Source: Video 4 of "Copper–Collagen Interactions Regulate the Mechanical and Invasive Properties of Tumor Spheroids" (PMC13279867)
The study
The authors grow human glioblastoma cells (U251-MG) inside a 6 mg/mL type I collagen hydrogel in a PDMS microfluidic chip, where they form 3D spheroids. Ionic copper (CuCl2) is dissolved in the medium fed through side channels, either from the start of culture or from day 6, once spheroids have formed. They compare spheroid growth, shape and protrusions with untreated controls.

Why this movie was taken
It is one of a set of live recordings used to follow protrusions at the spheroid edge. Single panel, brightfield, 40X, no fluorescent marker, 37°C and 5% CO2. The methods give one image every 20 min for 12 h, starting around day 9, which fits the 37 frames. Scale bar 20 µm; no clock is printed. The condition is not labelled: from the order of the videos it is probably copper added at day 6, at 0.01 or 0.025 mg/mL, but this is unsure.

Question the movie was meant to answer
Does the spheroid edge form protrusions into the collagen, and if so, how long are they and how do they behave over time?

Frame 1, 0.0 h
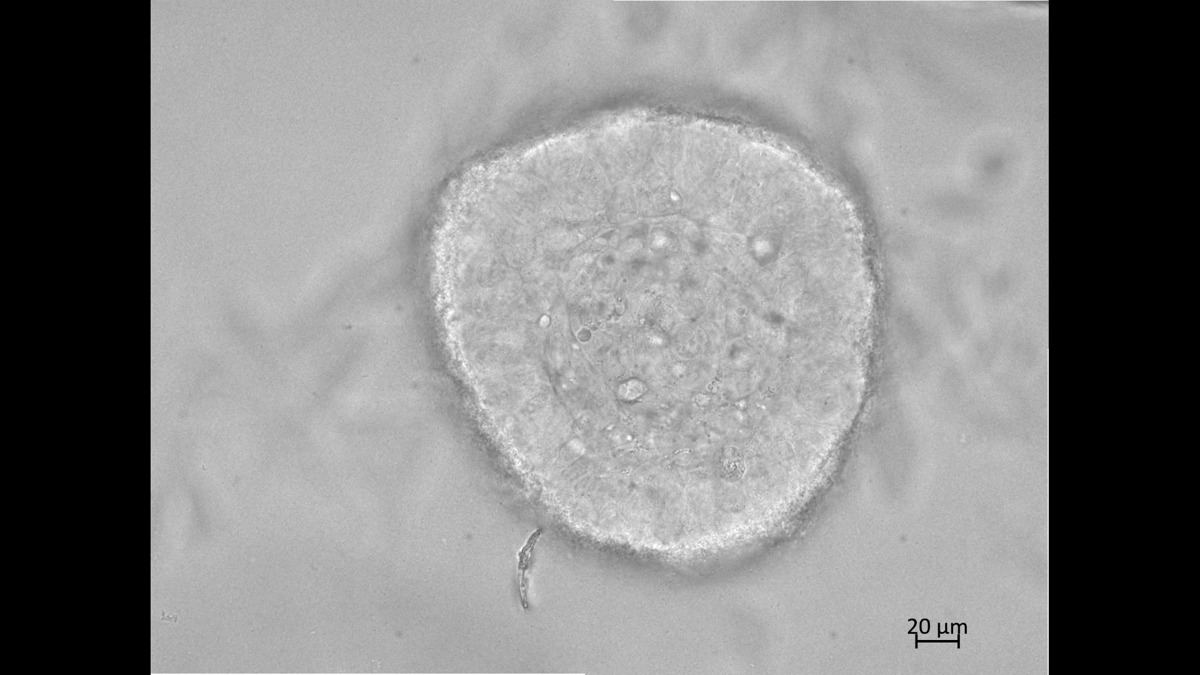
These U251 glioblastoma cells have grown into a compact, cohesive spheroid about 200 µm across, held in dense type I collagen. In such spheroids, cell-cell adhesion holds the mass together while cells at the surface grip collagen fibrils through integrins. To invade, an edge cell typically pushes out an actin-driven protrusion, pulls on the matrix with myosin and, in a gel this dense, often has to cut a path with metalloproteinases. Copper could act on either side of that contact: it is a cofactor for lysyl oxidase, which crosslinks collagen, it can bind collagen itself, and in excess it stresses cells. The recording asks whether the edge sends out protrusions and whether they persist.

At the start, the spheroid is not visibly invading. Its margin is smooth and rounded with a thin granular rim, and no process in focus clearly crosses into the gel. Cells are packed too tightly to outline individually, though curved boundaries and rounded, refractile bodies, possibly vacuoles or dying cells, show in the interior. The one sharply focused candidate is a slender spindle roughly 35–40 µm long, its tip almost touching the lower margin. It may be a protrusion, an escaped cell or inert material; only movement or shape change will tell. Blurred, elongated bodies also lie around the spheroid, one of them reaching the left margin in projection. They are probably cells at another depth, so that contact may be only apparent.

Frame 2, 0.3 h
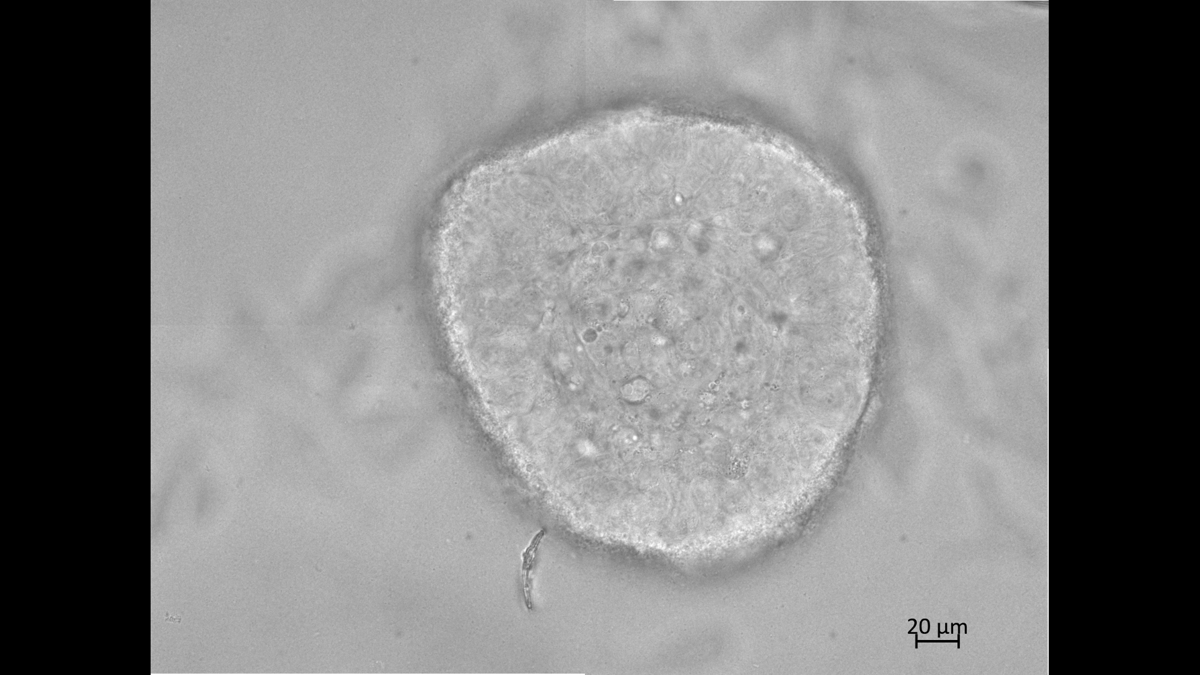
The spheroid has not begun invading in these first 20 minutes: its surface cells remain cohesive, and no process extends into the collagen. The margin, the spindle and specks in the gel all shift together by about 2 µm, so this is drift of the sample, not migration or growth. A slight change of focal plane also explains why some interior boundaries and refractile bodies fade while others sharpen, so I would not read that as cells rearranging or dying.

The spindle keeps its length, curve and gap from the margin. An active protrusion would probably have changed its tip by now, which leans slightly toward a quiescent cell or inert material, though one interval cannot decide it. A low, rounded bump a few micrometres high is now more visible on the lower right flank. It could be a small bleb or an edge cell starting to push outward, or simply part of the surface brought into focus; it needs to grow or persist before it counts as a protrusion.

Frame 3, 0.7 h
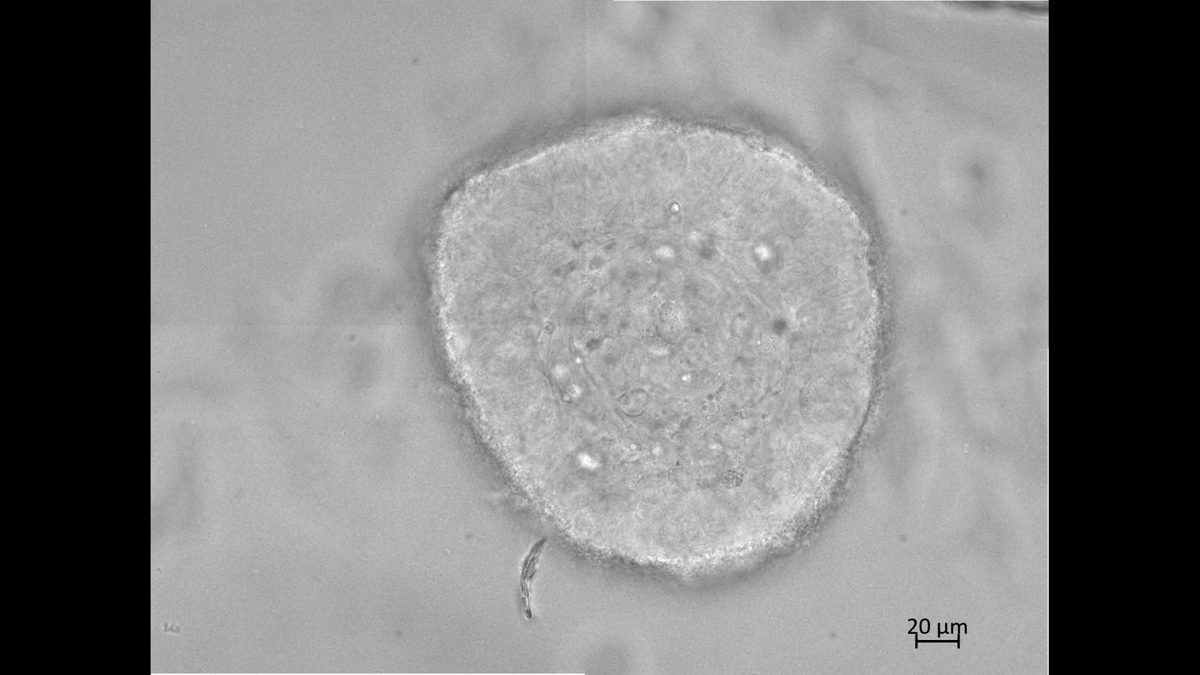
The spheroid still holds together as one mass, with no measurable extension into the collagen. Its upper and lower margins, the spindle and the granular body deep in the lower interior all move the same way by about 5 µm, so the sample has drifted again and the edge cells have not advanced. The low bump on the lower right flank no longer stands out, which argues against a growing protrusion. Faint wisps now lie just outside the lower left margin, but they are too blurred to tell cell processes from surface texture or collagen.

In the gel beside the left margin, a blurred body that was elongated 20 minutes ago has become compact and round, with a dark centre inside a pale ring. It is probably a cell at another depth drawing in its processes, either to divide or simply retracting.

A shifted focal plane now shows slender, curved boundaries running roughly concentrically around the core. Cells there are probably elongated and wrapped around one another, as compaction often produces in other spheroids, though this is newly visible rather than newly formed. The spindle keeps its length and gap from the margin, strengthening the case for a quiescent cell or inert material.

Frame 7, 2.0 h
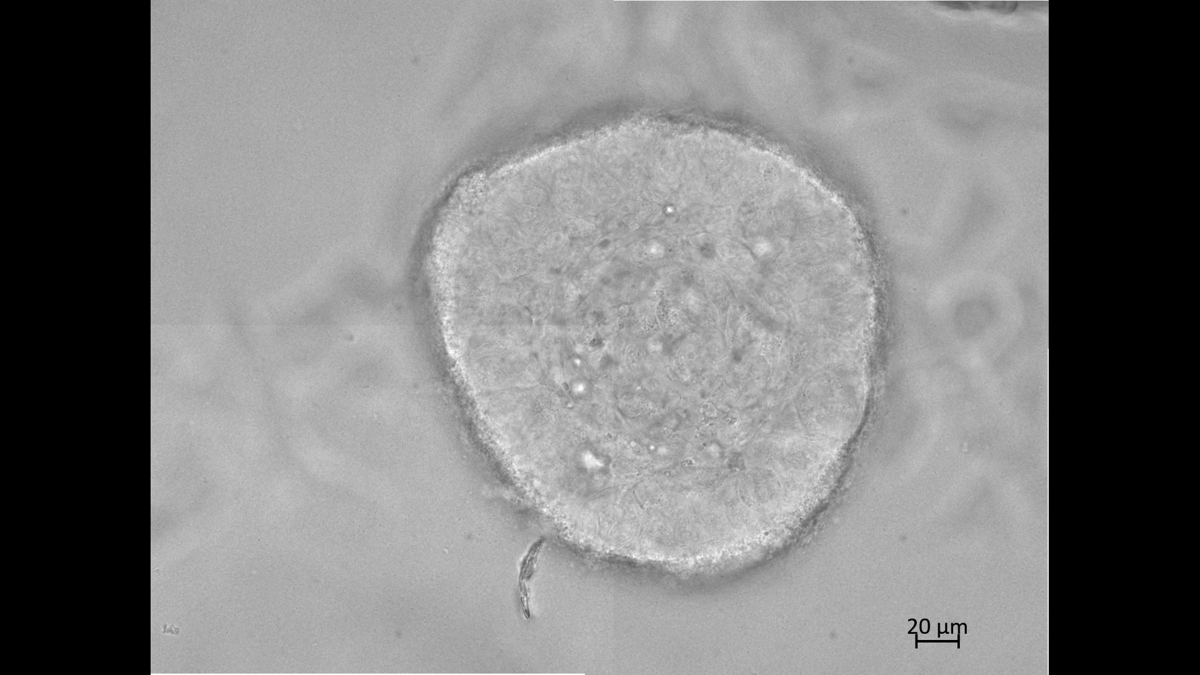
The spheroid still contains its cells, while a cell out of focus just outside it has probably divided. The round body beside the left margin stayed round, about 17 µm across, at 1.0 h, became notched at 1.3 h and showed two dark bodies about 25 µm apart at 1.7 h. By 2.0 h both had flattened toward a single line. Rounding, splitting and respreading in that order fit mitosis, although blur hides any chromosomes.

Edge cells have not advanced measurably into the collagen: relative to the spindle, the margin differs by only about a micrometre, so I read no growth or invasion. The spindle has now kept its length and bend for two hours, which makes an actively extending protrusion unlikely. The wisps beside the lower left margin have persisted in the same place without lengthening, so they are probably a real structure, perhaps short processes or collagen held against the surface.

Inside, several refractile bodies have shifted a few micrometres in different directions, which shared sample drift cannot explain. Cells may be slowly rearranging within the cohesive mass, although a changing focal plane could produce part of this. In the upper right, fine boundaries now show running toward the margin, suggesting that some outer cells are elongated radially, unlike the concentric core, but no cell there breaches the edge.

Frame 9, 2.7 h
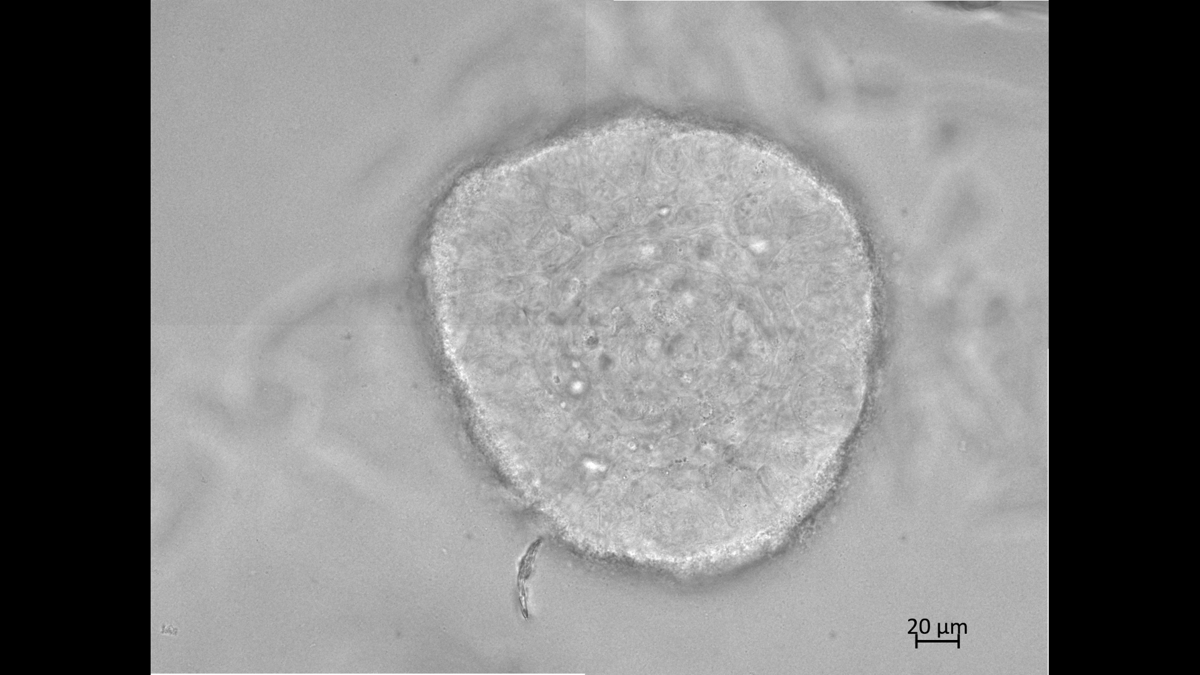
The spheroid's edge cells still stay together and do not push into the collagen in focus, while cells outside its focal plane are clearly active. Beside the left margin, the pair seen at 1.7 h has spread into a long, blurred strand, about 100 µm long at 2.3 h and nearer 75 µm now, one end meeting the spheroid in projection. Because it formed from the two separating bodies, it is probably two daughter cells stretched end to end, but a protrusion from another depth of the spheroid cannot be excluded. Farther out, another blurred body has just become round.

The margin keeps its outline, and the spindle and the wisps at the lower left keep their form. A pale, rounded body a few micrometres across sits just outside the right margin, and has stayed there for at least 20 minutes. It could be a bleb, shed debris or something brought into focus, and it has no visible stalk. The blurred, ring-like shape in the gel to the right has broken up while nearby specks and the spindle barely moved, so it too is probably a motile cell, though a focus change could contribute.

Inside, the large refractile body in the lower left has flattened and shifted about 3 µm, while upper ones moved differently. This modestly supports slow internal rearrangement. Sharper cell outlines probably reflect focus.

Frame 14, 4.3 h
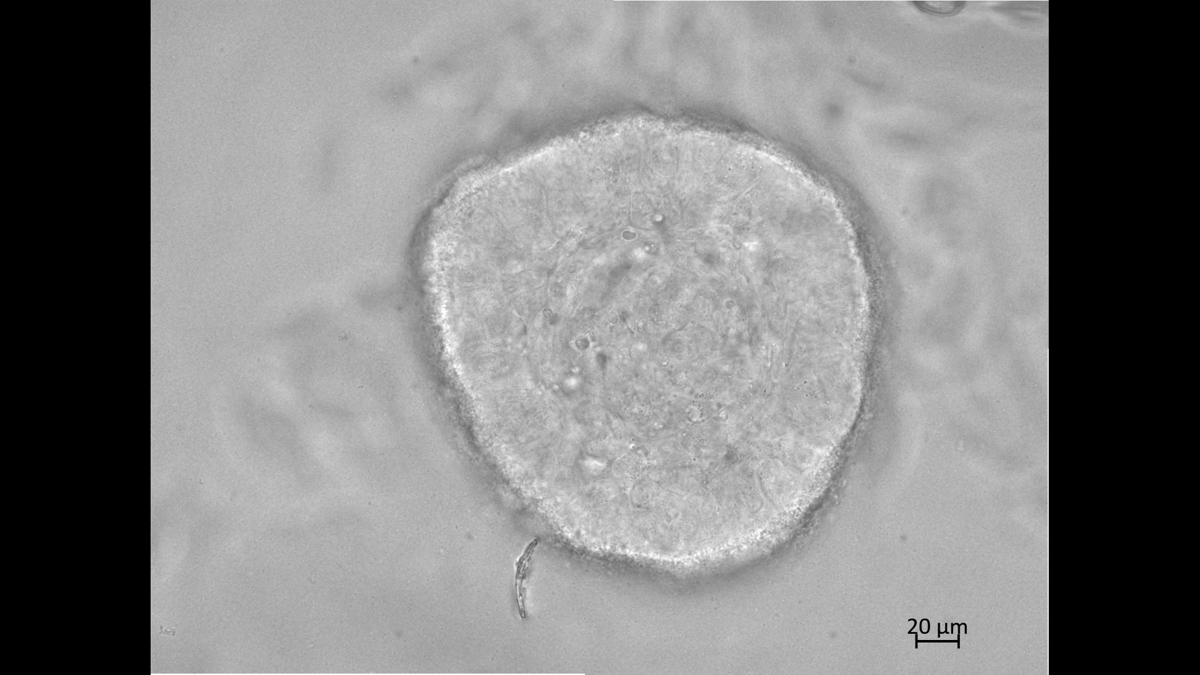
The cells around the spheroid keep dividing and moving while its edge cells remain cohesive and make no sustained extension into the collagen. The blurred round body in the gel to the lower left was sharply ringed at 3.0 h, became a pair at 3.3 h, and its halves drew apart by 3.7 h, so this is probably a second division. The long strand at the left margin shortened to about 60 µm by 4.0 h and has now parted into a compact body near the spheroid and a separate one farther out. That favours two cells lying end to end over one long protrusion.

The spheroid's own surface may not be entirely quiet. The pale body beside the right margin stayed within a few micrometres of the edge, briefly looked like a short nub near 3.3 h, then faded and is gone now. That fits a bleb or short process being withdrawn, though debris leaving focus would look similar. A low, translucent bulge now shows on the upper left shoulder; it needs to persist or grow before I count it. The spindle is unchanged. On the right, long blurred streaks appeared and then dispersed, again probably motile cells at another depth.

Inside, vacuole-like bodies shifted a few micrometres, slightly more than the margin did, consistent with slow rearrangement. Some now look like rings and the concentric outlines have faded, probably through focus.

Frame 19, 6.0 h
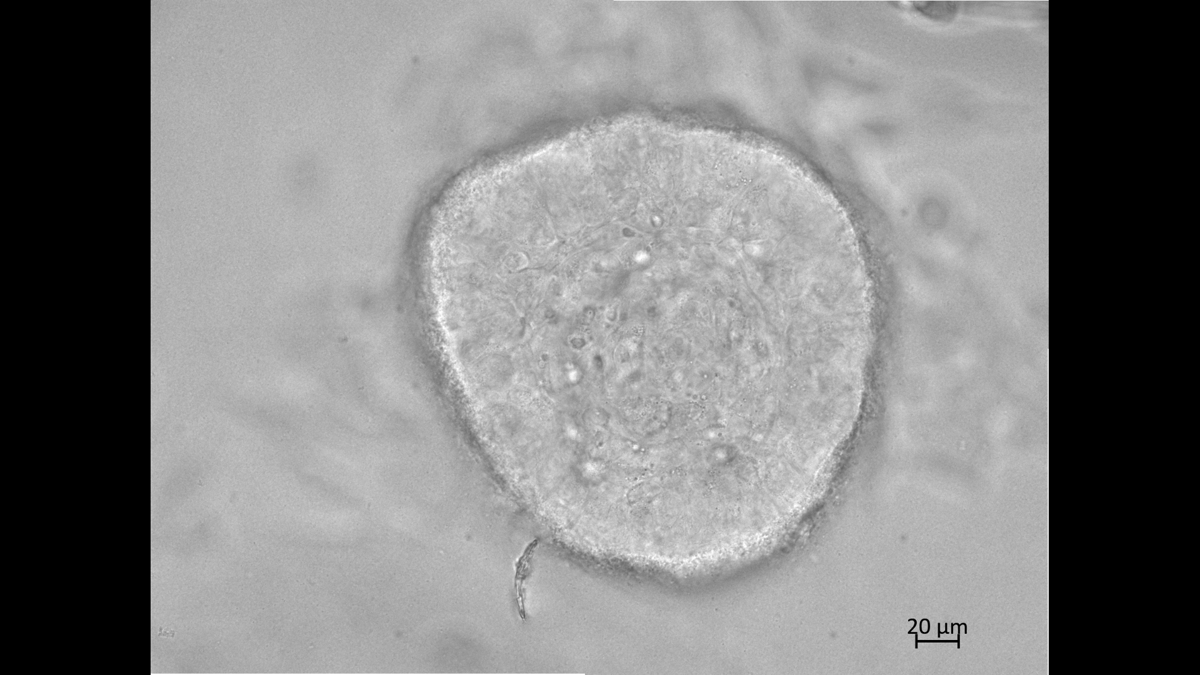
The spheroid's edge cells seem to make only brief, shallow outward movements, and none becomes an invading process. The low bulge on the upper left shoulder lasted about 20 minutes more, flattened by 5.0 h, and left a smooth margin. That fits a broad bleb or short-lived lobe that was withdrawn, although loss of focus could also hide it. A small, dark granular lump now sits on the lower right flank; it has yet to prove itself. The spheroid's outline otherwise shifts by about a micrometre and the spindle is unchanged.

Cells outside the focal plane stay busier. In the gel to the upper right, a blurred body has rounded up since about 4.7 h and is now a small, sharp ring about 15 µm across, as a cell preparing to divide would look. In the gel to the left, one blurred body moved roughly 10 µm and went from elongated to rounded while nearby specks held still, so it is probably a motile cell.

Inside, an oval, cell-like outline about 10 µm long has appeared in the upper left, and branching boundaries have sharpened. Additional refractile bodies are visible lower down, possibly vacuoles or dying cells. Internal rearrangement probably continues, but refocusing could reveal much of this.

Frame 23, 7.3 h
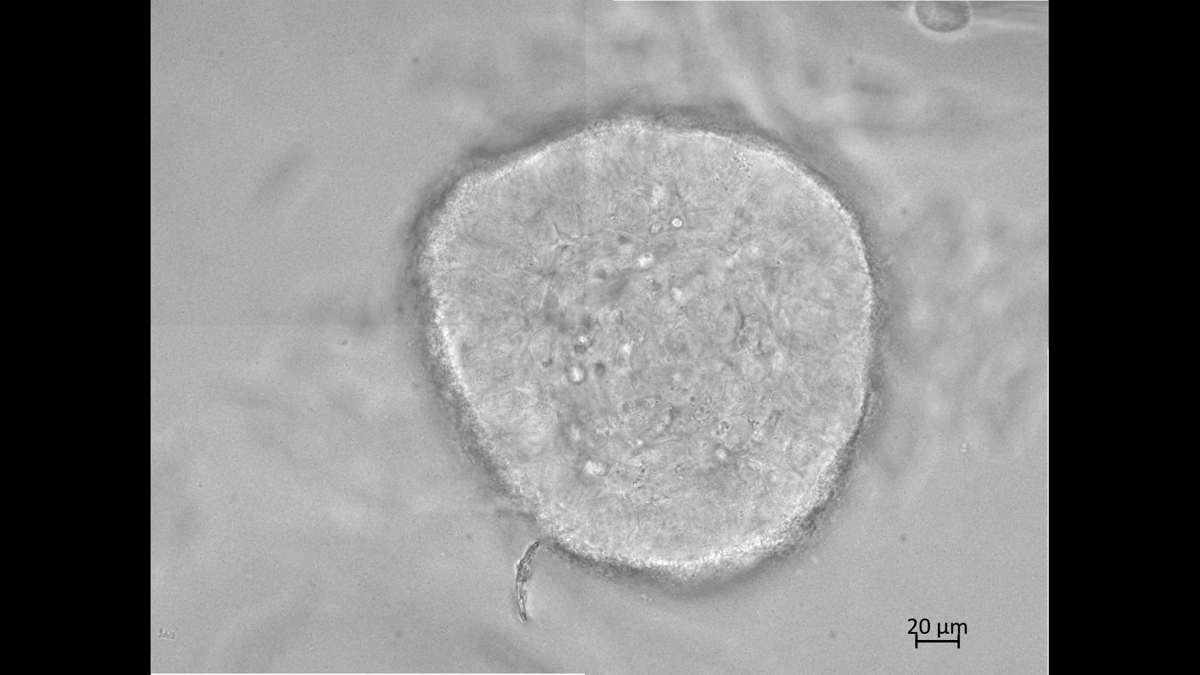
The spheroid neither invades nor measurably changes shape, while a cell beside it has probably divided. The ringed body in the gel to the upper right was replaced at 6.3 h by two dark bodies about 17 µm apart, which drew out along a line by 6.7 h and lost their compact form by 7.3 h. That is the rounding, splitting and respreading expected of mitosis, at another depth.

On the upper left shoulder the rim looks more cornered from about 6.3 h, with a shallow dent beside it, but the margin there has moved less than 2 µm and a similar corner was visible near 3.3 h. Focus or slight uneven pulling by surface cells could both explain it. No process crosses into the gel, and the lump on the lower right flank has not grown.

The blurred body in the gel to the left alternated between compact and elongated and moved about 10 µm farther from the spheroid while the spindle stayed put, strengthening the case for a motile cell. In the far upper right, an object cut off by the field edge became a sharply outlined round body about 25 µm across, probably a cell rounding up for division or after retracting, or simply moving into view. Inside, the oval outline lasted about an hour before fading, and the branching boundaries persist, so these are real cell contours rather than flicker.

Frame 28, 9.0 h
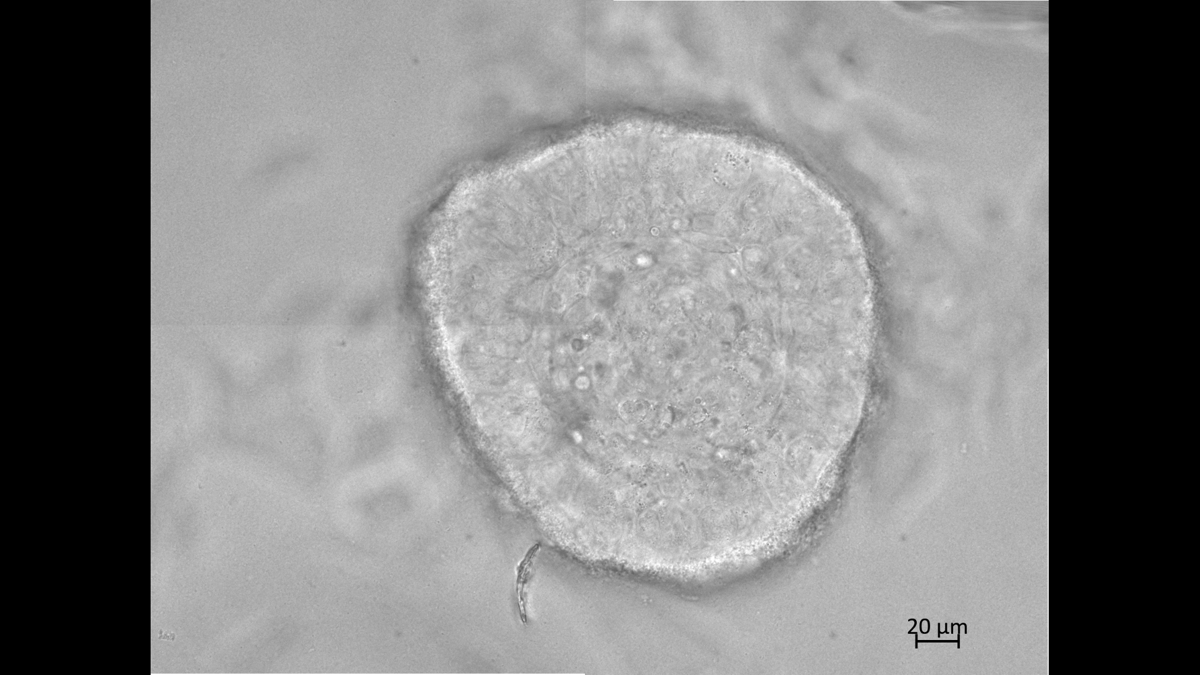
The spheroid's edge cells still hold together and send no process into the collagen. The upper-left corner remains, and the left flank has moved outward by only 1–2 µm, with less change elsewhere, so any growth is slight. Nine hours without change in the spindle argue strongly against an active protrusion.

The cell at the far upper right probably divided. It stayed round until 7.7 h, appeared as two smaller rounded bodies at 8.0 h, then lost its round profile and left flattened streaks by 9.0 h. Rounding, splitting and respreading on this timescale fit mitosis, although the field edge hides too much to exclude retraction or movement out of view. It is better focused than the earlier dividing cells, yet behaves as they did. In the gel to the lower left, a blurred body with a dark centre and a pale ring has formed by 9.0 h out of diffuse pale patches, probably another cell rounding up at another depth or moving nearer focus.

Inside, radially elongated outer cells now contrast clearly with the concentrically wrapped core. Because several vacuole-like bodies faded or became rings at the same time, refocusing probably reveals this layering rather than cells newly building it.

